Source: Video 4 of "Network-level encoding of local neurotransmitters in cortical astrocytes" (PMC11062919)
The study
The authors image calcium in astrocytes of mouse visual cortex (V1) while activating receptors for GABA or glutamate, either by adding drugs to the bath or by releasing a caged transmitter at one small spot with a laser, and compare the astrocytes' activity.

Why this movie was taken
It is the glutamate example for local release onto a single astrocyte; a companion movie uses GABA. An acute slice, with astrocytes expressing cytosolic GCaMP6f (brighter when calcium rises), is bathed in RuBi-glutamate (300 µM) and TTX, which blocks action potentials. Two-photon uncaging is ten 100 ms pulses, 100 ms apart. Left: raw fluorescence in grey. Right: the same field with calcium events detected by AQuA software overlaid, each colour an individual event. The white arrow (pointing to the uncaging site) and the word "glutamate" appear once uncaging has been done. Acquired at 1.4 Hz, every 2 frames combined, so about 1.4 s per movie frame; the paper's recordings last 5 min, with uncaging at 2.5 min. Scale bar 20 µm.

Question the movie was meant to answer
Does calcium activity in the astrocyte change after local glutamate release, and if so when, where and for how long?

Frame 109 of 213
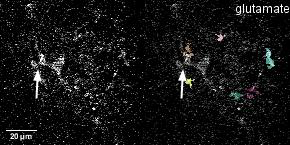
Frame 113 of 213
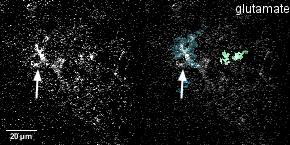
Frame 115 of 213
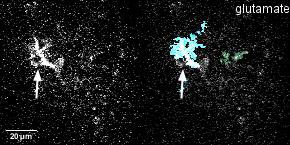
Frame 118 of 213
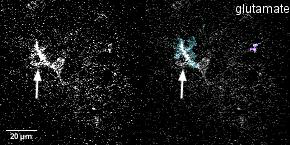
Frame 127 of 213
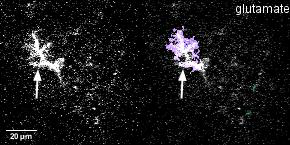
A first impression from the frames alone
A plateau lasting about two minutes lies under brief bursts after a two-second glutamate pulse. Seen: the process is dim through 106 baseline frames, climbs within about 3 s of uncaging and then stays about 2.5-3 times baseline between scored bursts until about frame 192. At the last frame it is still about 1.7 times baseline. The fine branches and soma fall quickly after each burst while the process does not, so one compartment holds two kinds of signal. Known from other work: transporters clear glutamate far faster than this. Inference: a slow local state, such as persistent IP3, store-operated entry or sodium loading that reverses the Na/Ca exchanger, outlasts the transmitter and sets a platform for bursts. Local laser injury is the main rival. The shorter response to similar light in the companion GABA trial weakens that rival but does not exclude it.

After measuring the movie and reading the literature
Two-minute calcium plateau; cause untested, light suspected
In one astrocyte, a branch stays bright for about two minutes under shorter flashes after one brief local release of glutamate; no blocker or light-only test was done on this cell, and an earlier GABA trial on the same cell left a long-lasting bright segment where its laser hit.

What is missing comes first. No light-only, blocker or repeat trial exists for this cell, and none of the three other uncaging movies opened shows the whole pattern. The finding rests on one trial in one cell, and its cause is untested.

Within that trial the plateau is real. The field does not move, the background does not change and the process keeps its width. The branch between release site and soma starts to brighten within a few seconds, reaches its top about 11 s after the arrow, and stays about five to six times baseline between five bursts until frame 192, some 110 s. It then decays with a time constant near 33 s, and is about threefold up at the end. The first reader's 2.5-3 times is the same signal in a wider region without background subtraction.

Two parts of the description need trimming. A third of the pixels in that branch are clipped, so the video cannot show how large bursts are there. And the compartments form a gradient: branchlets more than 3 um away return nearly to rest between bursts, nearer ones keep a raised floor, the soma keeps 1.3-1.4 times.

The first reader took the GABA trial as evidence against injury. Aligned, the two movies show the same astrocyte, and the GABA laser site tells another story. It was dim, jumped at uncaging and was still about fivefold up at the end, after the surrounding response had ended. A C-shaped bright segment lies there throughout the glutamate baseline and contains the four largest of 766 patch changes between the two baselines. By inference GABA came first and the segment outlasted an interval of over 20 min. A light effect is the simplest cause, but the segment is no inert scar: it brightens with the glutamate bursts.

Whether light also feeds the glutamate plateau is open. The rise lasts longest at its origin, 60% left against 11-33% elsewhere, but a calcium source retreating to its origin would look the same. My earlier reading that the origin did not fall was mostly clipping. I put a receptor response alone (43%) about level with a mixture of receptor and light effects (40%).

The paper reports prolonged rises near the site and shows cell-averaged rasters and null group controls, although single control cells rise strongly. Plateau and multi-peak responses to brief agonist are already known in cortical astrocytes. What remains new is the two components together in one glutamate-stimulated process. The deciding test is light with RuBi-glutamate under LY341495 in one cell, with the spot re-imaged 20 min later.

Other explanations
1. Mixture of receptor response and a lasting light (or light plus RuBi) effect near the target, about 40%. For: the GABA movie shows the same cell (baselines correlate 0.88 after alignment). Its site was dim before, jumped at uncaging, and was still about 5x at the end, although the surrounding response ended by about frame 140. A C-shaped segment there is bright through the whole glutamate baseline, 5.0-6.6x after gain correction; the 4 largest of 766 patch-to-patch changes all lie on it. Inferred: GABA came first and the segment outlasted the stated >20 min interval. In the glutamate trial the rise also lasts longest at its origin (60% left against 11-33%). Against: the segment is not an inert scar: in the glutamate trial it rises by 40 grey levels (baseline SE 4.7) during bursts, a neighbouring ring by 5, so it holds working sensor; the GABA spot itself declines slowly (7.2x to 5.0x); and a source that simply retreats to its origin would give the same 60%. 
2. Light injury alone, about 12%. For: single cells in ED Fig. 2a with large rises under LY341495 (to about +3) or laser only (to about +2), by eye; 0-30 s event rise laser-only raw p 0.011, adjusted 0.12, LY341495 raw p 0.027, adjusted 0.30; 800 nm light at 8 mW starts oscillations in GH3 cells. Against: group nulls, decay, unchanged width. 
3. Sodium loading with reversed Na/Ca exchange as main cause, under 4%: the model needs prolonged sodium. 
4. Drift, focus, bleaching, swelling or clipping as whole cause, under 2%: excluded by checks.

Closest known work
Nearest: PMC5660282 (opened, passages): 63 ms focal ATP on cortical astrocytes in slice gives Single-Peak, Multi-Peak, Plateau and Long-Lasting responses, more Multi-Peak in processes than soma; blocking store-operated channels removes plateaus in the model and in cited experiments. Left as new here: glutamate uncaging, and plateau and bursts together in one process with a floor graded by distance, in one trial. 
PMC11062919 (opened, source): prolonged rises near the site; same data, components not separated. 
PMC2324058 (opened, passages): 800 nm femtosecond light at 8 mW starts calcium oscillations in GH3 cells without caged compound; other cell type. 
PMC6102320 (opened, passages): Na/Ca exchange model; sustained state only with prolonged sodium. 
PMC5585307 (opened, passages): store-operated entry and sustained ATP signals in optic nerve glia. 
PMC5330534 (opened, no matching passages).

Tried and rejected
Own claim withdrawn: that the origin does not fall by the end. In less-clipped pixels it falls to 60%. Own claim narrowed: the mark at the GABA site is not an inert scar, since it brightens with bursts. Drift, bleaching and width change: excluded. Clipping: real, does not create the plateau. Whole-pattern repeat in other uncaging movies: 0 of 3. The site ROI in the GABA network movie (constant 5.4x) was the arrow and was discarded; so were ratio-map hits at the frame edge and arrow. Literature searches found no same plateau after uncaging in the titles and openings shown.

